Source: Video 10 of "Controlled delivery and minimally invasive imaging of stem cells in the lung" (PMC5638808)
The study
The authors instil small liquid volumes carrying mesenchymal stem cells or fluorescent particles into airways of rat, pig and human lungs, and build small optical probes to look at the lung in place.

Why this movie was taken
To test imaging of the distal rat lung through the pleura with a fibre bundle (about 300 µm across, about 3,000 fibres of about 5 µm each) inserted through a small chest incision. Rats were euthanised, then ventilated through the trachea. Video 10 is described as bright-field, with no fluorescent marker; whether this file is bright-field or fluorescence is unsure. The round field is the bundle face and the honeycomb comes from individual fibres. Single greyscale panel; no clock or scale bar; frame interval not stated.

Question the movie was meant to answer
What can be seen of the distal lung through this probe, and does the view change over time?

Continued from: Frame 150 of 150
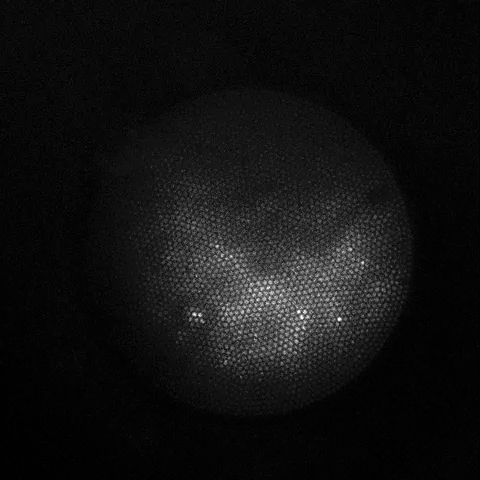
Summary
The system is the outer surface of a dead rat's lung: moist pleura over alveoli held open by surfactant and emptied by elastic recoil and surface tension. Without heartbeat or breathing effort, the passive tissue moves only when something drives it, most likely the ventilator.

The surface repeats one sequence four times. It rests, changes tilt or contact (onsets near frames 11–12, 51–52, 90 and 129–130), slides about 70 µm toward the lower rim in every cycle (taking the face as 300 µm), returns quickly and settles. Its landmarks fan apart on each slide and draw together on each return. A strong reflection is largest at frames 25, 64, 104 and 143 and lost or collapsing at frames 27, 66, 105 and 145, giving a period of about 39 frames. The pattern is fully still only at frames 1–10, 38–50, 79–88 and 118–128; the movie ends while the fourth return is still settling.

Ventilator filling followed by passive emptying is the best explanation. A probe rocked purely sideways would not spread the landmarks, but one rocking toward and away from the lung might. No ventilator trace or frame interval is available to decide.

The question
The movie answers it partly. The view clearly changes over time: rest at frames 45, 85 and 125 differs from the moving phases at frames 54–66, 93–105 and 131–145, and the change recurs regularly.

What can be seen of the distal lung is limited. The probe reports diffuse scatter, small bright points moving with the surface, and mirror-like flares, probably from moist pleura. No alveolar wall or vessel resolves, even at rest, so motion blur is not the only limit; contrast, focus, fibre spacing and surface glare may contribute. The paper's other files carry labels one number above their contents, so this is almost certainly the bright-field recording of the distal lung, not a fluorescent one. It cannot show filling of individual alveoli.

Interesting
1. The surface slides outward over about nine frames but returns mostly within three or four, with half or more of the path in a single frame, then decelerates (frames 96–110, 139–148). This could reflect controlled inflation followed by passive recoil; an ex vivo pig lung left to empty also deflated faster than it was inflated (PMC7746832). Sure of the asymmetry, less of its cause. A few doubled steps, such as frames 62–63, are probably skipped frames. Record airway pressure and flow in synchrony, and vary airway resistance.

2. Several bright points occupy almost the same places at frames 1, 45, 85 and 125; at frame 35 they do not, so permanently bright fibres are unlikely. The pleura regains nearly the same end-expiratory position, but its tilt or contact takes some eight frames longer to settle than its sliding. Fairly sure of both, unsure whether viscoelastic tissue or pleural fluid is responsible. Lengthen the expiratory pause, change end-expiratory pressure, and track pleural marks.

3. One widely spaced pair opens from about 95 to 115–120 µm on all four slides and closes to about 98–100 µm on all four returns, and marks across the face move as in an expanding sheet. A closer pair changes by no more than a fibre, too little to test this. If this is stretch it is about 25%; mouse lung surfaces inflated ex vivo stretched 7–22% at 0.5 ml and beyond 30% in places at larger volumes (PMC7746832). Sure of the spreading, unsure that it is tissue strain: glints shift with curvature, and a pleura approaching the probe could look magnified. Map fixed fluorescent beads while varying tidal volume.

